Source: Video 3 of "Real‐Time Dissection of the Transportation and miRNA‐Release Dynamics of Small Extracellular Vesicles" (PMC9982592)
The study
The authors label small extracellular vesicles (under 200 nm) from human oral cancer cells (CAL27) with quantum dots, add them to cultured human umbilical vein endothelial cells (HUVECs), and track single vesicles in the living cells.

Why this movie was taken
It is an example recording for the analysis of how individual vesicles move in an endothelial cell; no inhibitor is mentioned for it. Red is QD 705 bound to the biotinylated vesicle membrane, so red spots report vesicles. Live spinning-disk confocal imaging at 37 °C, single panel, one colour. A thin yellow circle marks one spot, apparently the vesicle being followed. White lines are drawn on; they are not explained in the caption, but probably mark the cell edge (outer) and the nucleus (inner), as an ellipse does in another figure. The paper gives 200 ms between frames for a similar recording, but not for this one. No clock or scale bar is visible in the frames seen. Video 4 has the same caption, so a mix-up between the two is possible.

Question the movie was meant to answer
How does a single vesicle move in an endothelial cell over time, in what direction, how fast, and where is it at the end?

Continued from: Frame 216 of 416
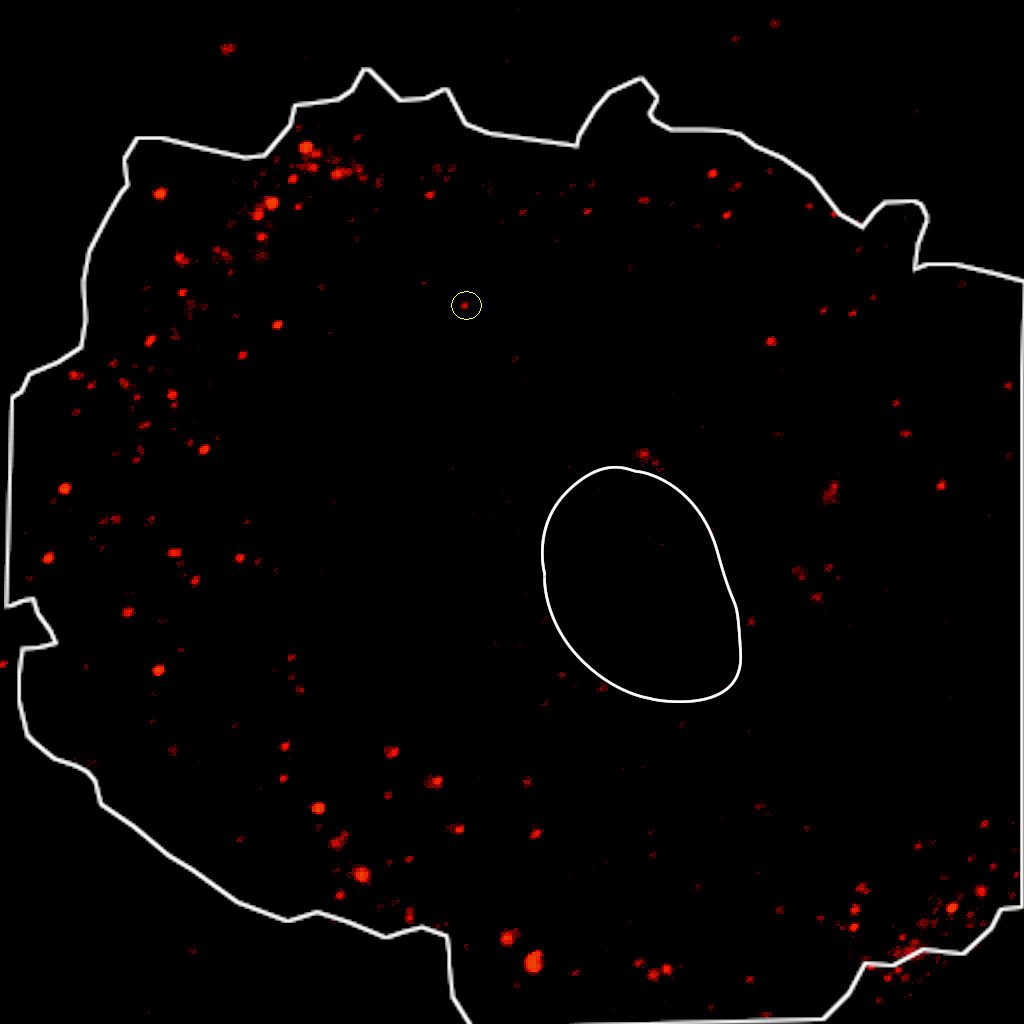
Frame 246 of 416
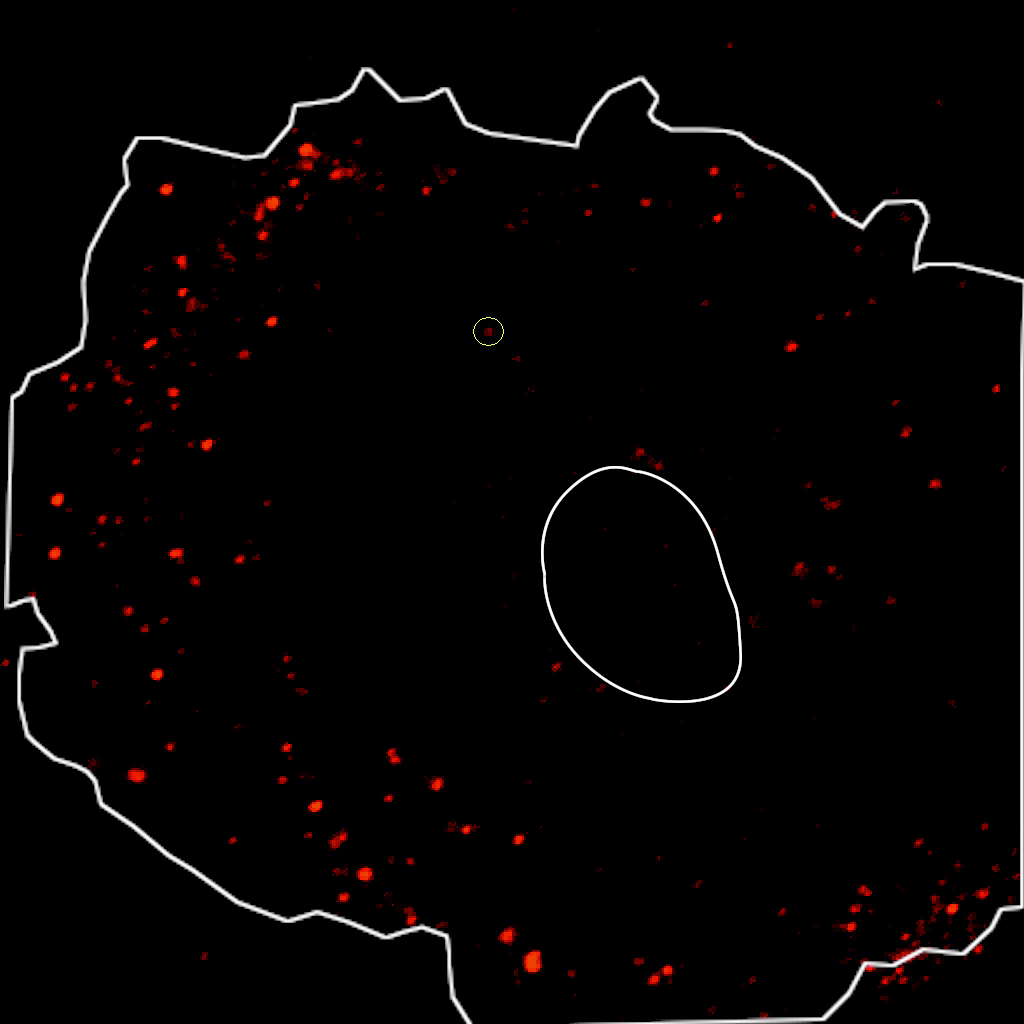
The circled vesicle's carrier keeps heading for the nucleus but loses most of its pace. It gains a little over one circle-width, at under half its previous average speed, and stays within about 10 degrees of the nuclear direction. It creeps steadily at first, then slows further in the last third without clearly reversing. Its path is bringing it up behind a dim vesicle that stays put, now a little over one circle-width ahead. A retained heading suggests the carrier is still guided by the same track, perhaps with fewer motors engaged or with kinesin opposing dynein. Drag from surrounding structures could look the same. The vesicle dims slightly at the end, again ambiguous between depth and blinking, and remains more than five circle-widths from the nucleus.

Across the cell, one bright vesicle beyond the nucleus moves about two-thirds of a circle-width sideways around it, mostly early, then stalls. At the lower-left periphery a large bright spot appears in the last three frames and shifts by more than a circle-width between them. No endosome nearby moves so fast, so it is probably loose material drifting through the medium. Sparse vesicles still mark the nuclear border, a little brighter than before.

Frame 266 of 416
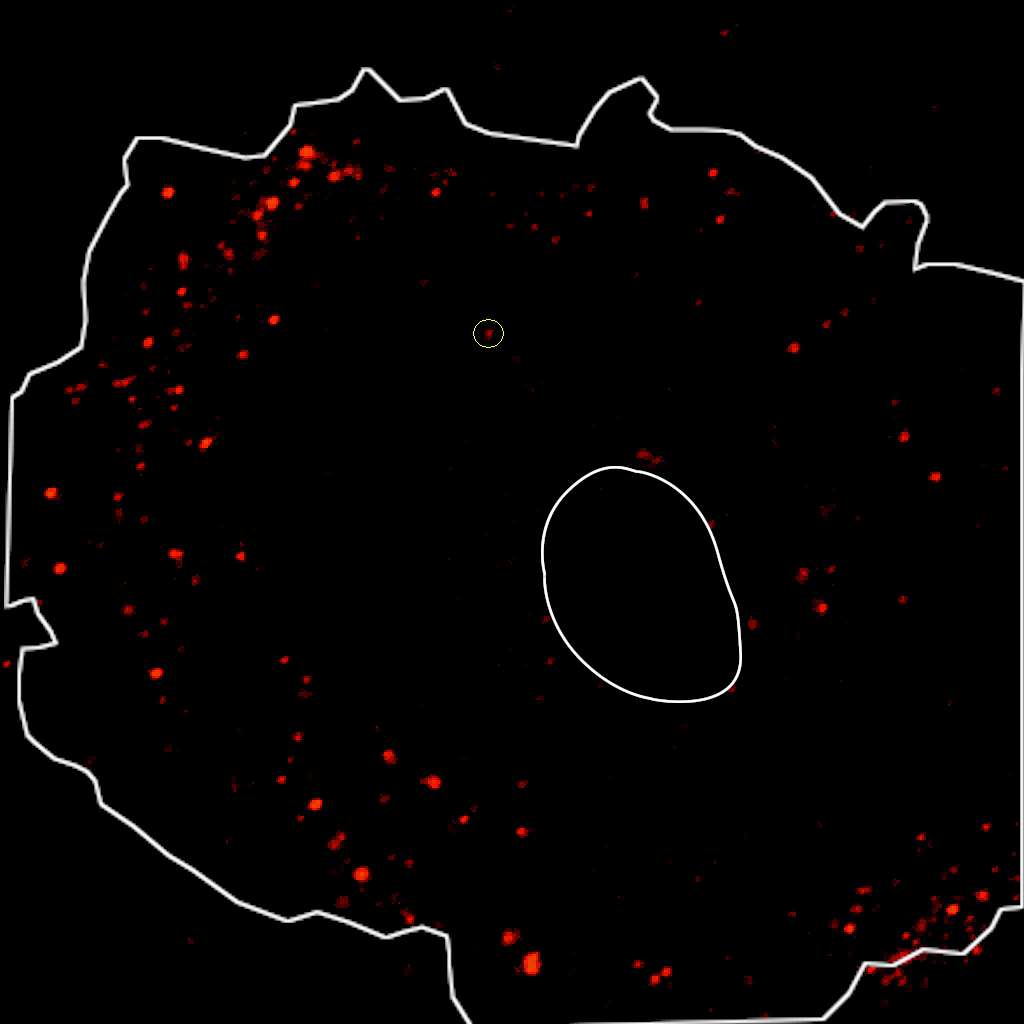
The circled vesicle's inward transport has stalled. Its carrier edges about a quarter of a circle-width toward the nucleus during the first half, then gives nearly all of it back, for almost no net gain. The earlier slowing has therefore become a hold, about one circle-width short of the dim stationary vesicle in its path. Opposing dynein and kinesin could balance like this; in a purified system, the two motors alone give runs, pauses and reversals (PMC10662051). A carrier that has let go of its track and is tethered by surrounding cytoplasm, or blocked by a structure holding the stationary vesicle, would look similar; the shift is too small to decide. The circled vesicle dims moderately and partly recovers, staying visible.

Elsewhere, two bright vesicles at the left margin move apart by about two-thirds of a circle-width, mainly because the lower one moves along the edge. One lower-left vesicle creeps half a circle-width inward. Short steps remain specific to each carrier. Vesicle signal at the nuclear border is slightly up, in spots that hold their places.

The large lower-left spot jumps by about a circle-width twice and vanishes, which fits loose material in the medium.

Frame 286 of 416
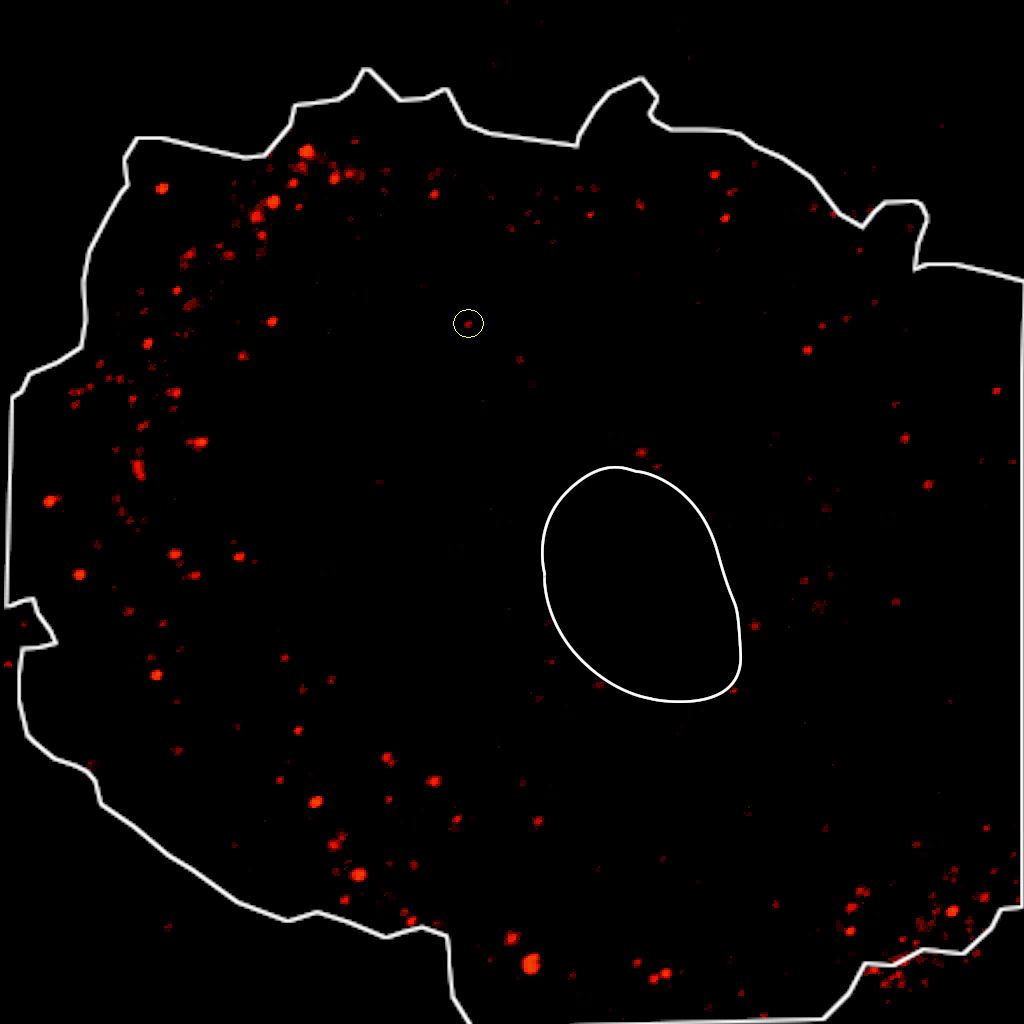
The circled vesicle's hold ends in a short retreat from the nucleus. Its carrier shifts outward, then sideways, during the first half and afterwards stays almost still. It ends about three-quarters of a circle-width away, with roughly 0.6 of that being net loss of approach, and now two circle-widths from the stationary vesicle it had stalled behind. The path is about 35 degrees off a straight retreat from the nucleus, so a brief kinesin pull, a switch of microtubule or drift of a tethered, partly detached carrier all remain possible. The vesicle dims only briefly while it moves, so the retreat itself is well located.

Other carriers still act independently. The lower of the two bright left-margin vesicles waits, then hops about two-thirds of a circle-width inward, mostly at the end. One below the nucleus creeps inward by a similar distance. Two vesicles on the far side of the nucleus blur and fade, probably by leaving the focal plane. The few vesicles touching the nuclear border stay in place, and their signal continues to edge up.

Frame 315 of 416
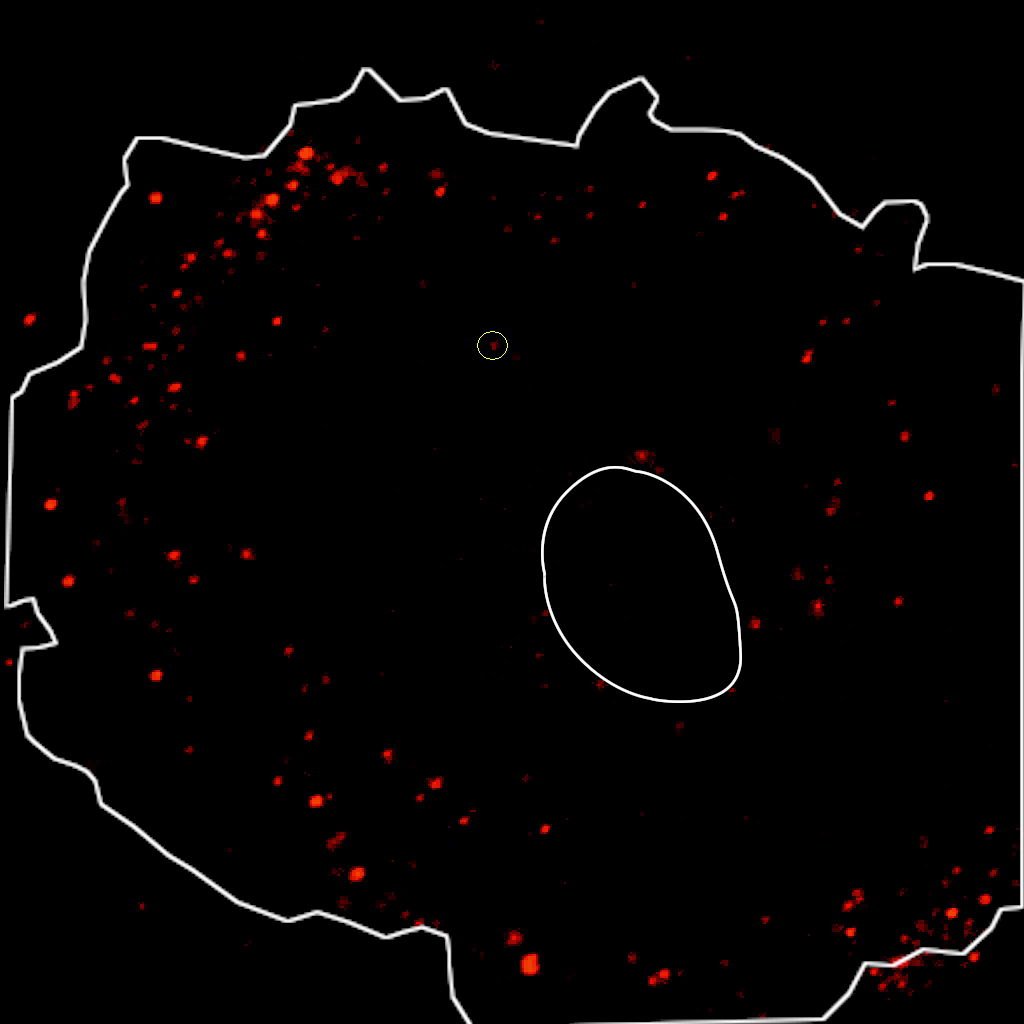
The circled vesicle's retreat was temporary: its carrier re-engages and heads inward again. It scarcely moves at first, then advances steadily, covering a little over one circle-width without visible reversal. Most of that is net approach, which recovers the recent loss and takes it slightly deeper than its stall, to less than a circle-width from the stationary vesicle. The path starts obliquely, about 30 degrees off the nuclear direction, then bends inward. Dynein regaining the upper hand, perhaps with a change of microtubule, would fit; the restart weakens the idea that it had lost transport for good. It is dim at the end and still about five circle-widths from the nucleus.

The lower of the two bright left-margin vesicles gives back over half of its inward hop in one early outward step, then largely holds, so bidirectional motion is not unique to the tracked carrier. Two dim vesicles beyond the nucleus brighten nearly in place. If they are the ones that faded earlier, that supports a reversible focus change rather than loss. The spots at the nuclear border also brighten without visibly moving, so the same focus change may explain part of that gain.

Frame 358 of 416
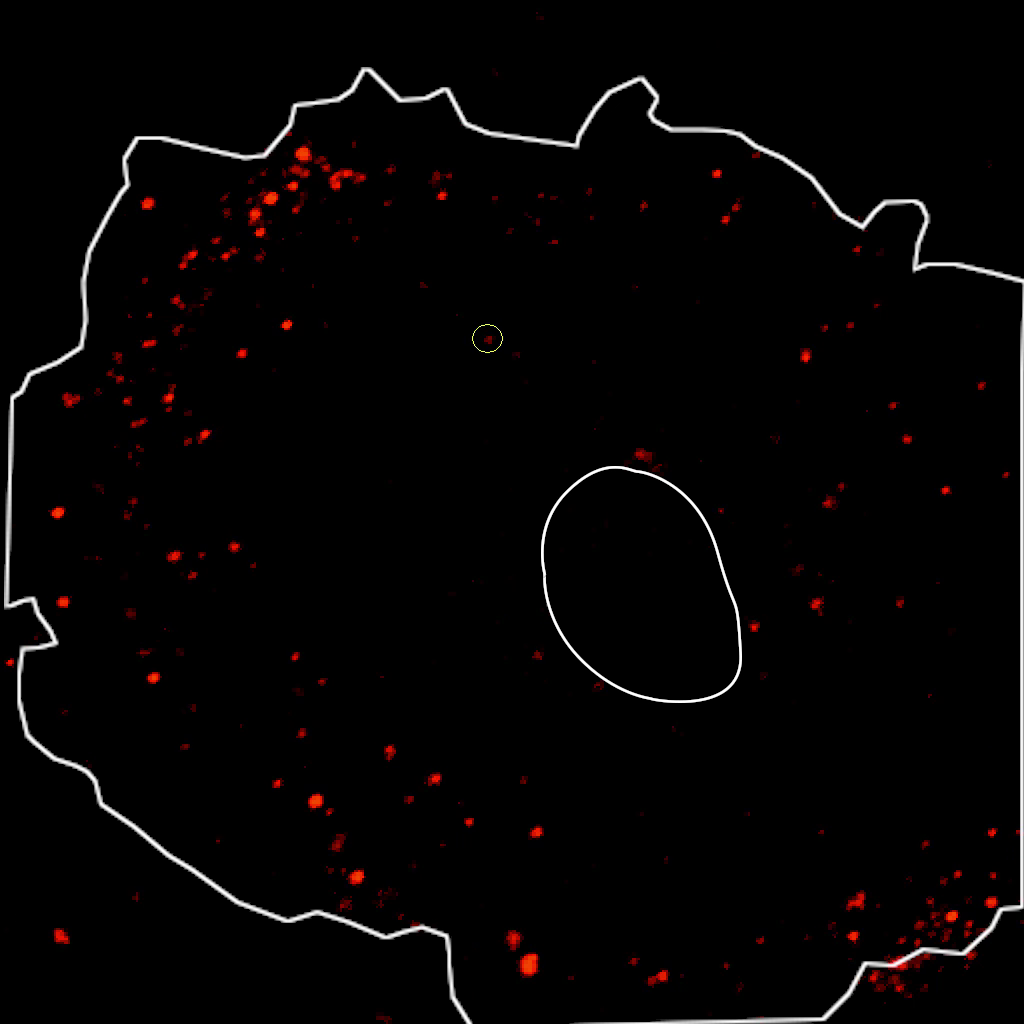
The circled vesicle's inward restart has not lasted: after a slight further advance its carrier retreats by about 0.6 of a circle-width, steps forward again and returns. The forward step is obliquely inward and covers roughly three-quarters of a circle-width in about ten frames. The net loss is only about a third of a circle-width, leaving it more than five from the nucleus. The vesicle is reasonably bright while it does this, so the to-and-fro is real movement rather than poor location. Opposing motors taking turns would explain it, as would a tethered carrier swinging about its anchor.

Each advance, like the earlier one, ends about a circle-width or less from the same dim, stationary vesicle, without contact or merging. Whatever holds that vesicle, perhaps an organelle or a microtubule crossing, may also be blocking the carrier.

Elsewhere, the lower bright vesicle at the left margin waits, then runs about two-thirds of a circle-width along the edge; the upper one also shifts late, but less. Of two vesicles deeper on that side, one moves inward and the other outward, which argues against whole-cell drift. Several vesicles now border the nucleus, still few.

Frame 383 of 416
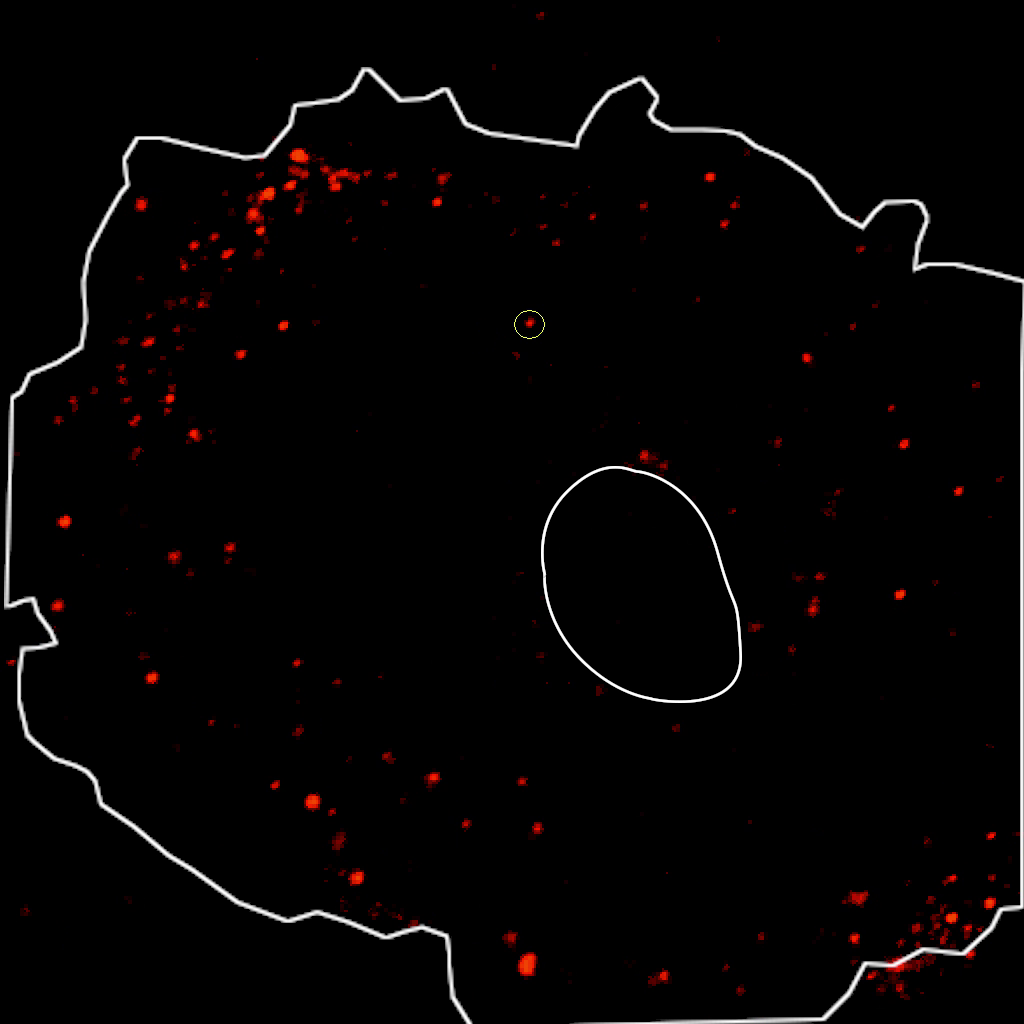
The circled vesicle's carrier leaves its hold by switching direction instead of pushing further inward. It hovers with little net movement for about the first half of the interval, then runs roughly one and a half circle-widths sideways, speeding up toward the end. The path lies more than 70 degrees off the nuclear direction and drifts slightly closer to the upper cell edge, so its distance from the nucleus barely changes. It passes the stationary vesicle at a distance of just under one circle-width, on the side away from the nucleus, so the carrier is going round that place rather than through it. Once moving, it travels at a pace similar to its longest run, so the stalled carrier had not lost transport. Such a detour fits either a microtubule crossing or an obstacle that forces a change of track. The vesicle also brightens.

Elsewhere, a blurred spot near the left margin resolves into dimmer, separating spots, probably several carriers dispersing. One vesicle deeper on that side creeps about a third of a circle-width outward, mostly in the second half. Signal at the nuclear border has stopped rising.

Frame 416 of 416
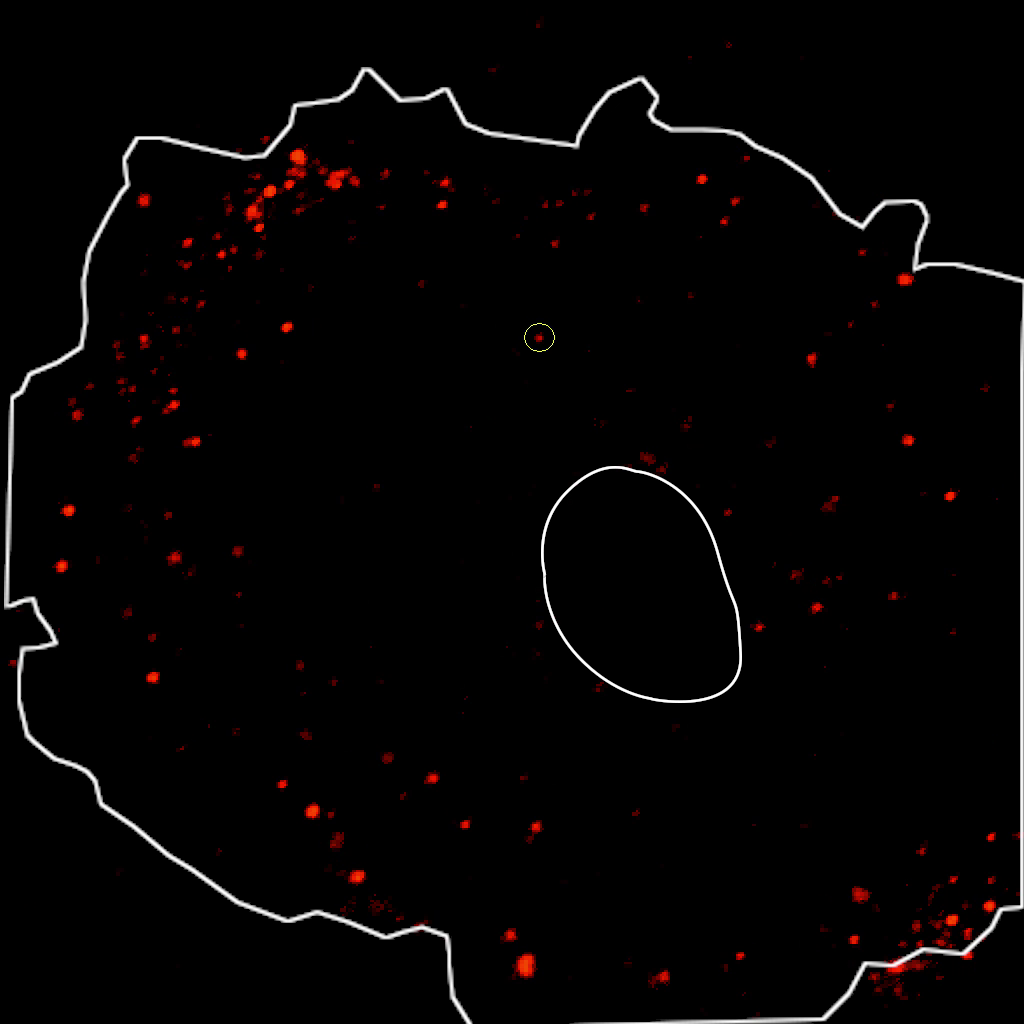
The circled vesicle's carrier turns from sideways to inward, then stalls again. It coasts about half a circle-width further and holds briefly, then advances about two-thirds of a circle-width, roughly 30 degrees off the nuclear direction, before staying almost still. A dynein pull after a change of microtubule would fit, but the step is short and the vesicle is dim for part of it. It has now rounded the stationary vesicle and stops just under a circle-width beyond it, about five circle-widths from the nucleus. Over the recording, it has left the peripheral band in runs of varied direction, broken by holds and reversals, without reaching the nuclear border.

Elsewhere, the lower bright vesicle at the left margin travels about one and a third circle-widths along the edge, fast at first, and halts nearly two circle-widths from the upper one. A bright spot appears abruptly at the upper-right edge in the final frame, its origin unknown. A small group of vesicles now lies beside the nucleus, where there was almost none at the start. They brightened mostly in place over the recording, so slow delivery and a focus change both remain possible. Most vesicles are still confined to the periphery.

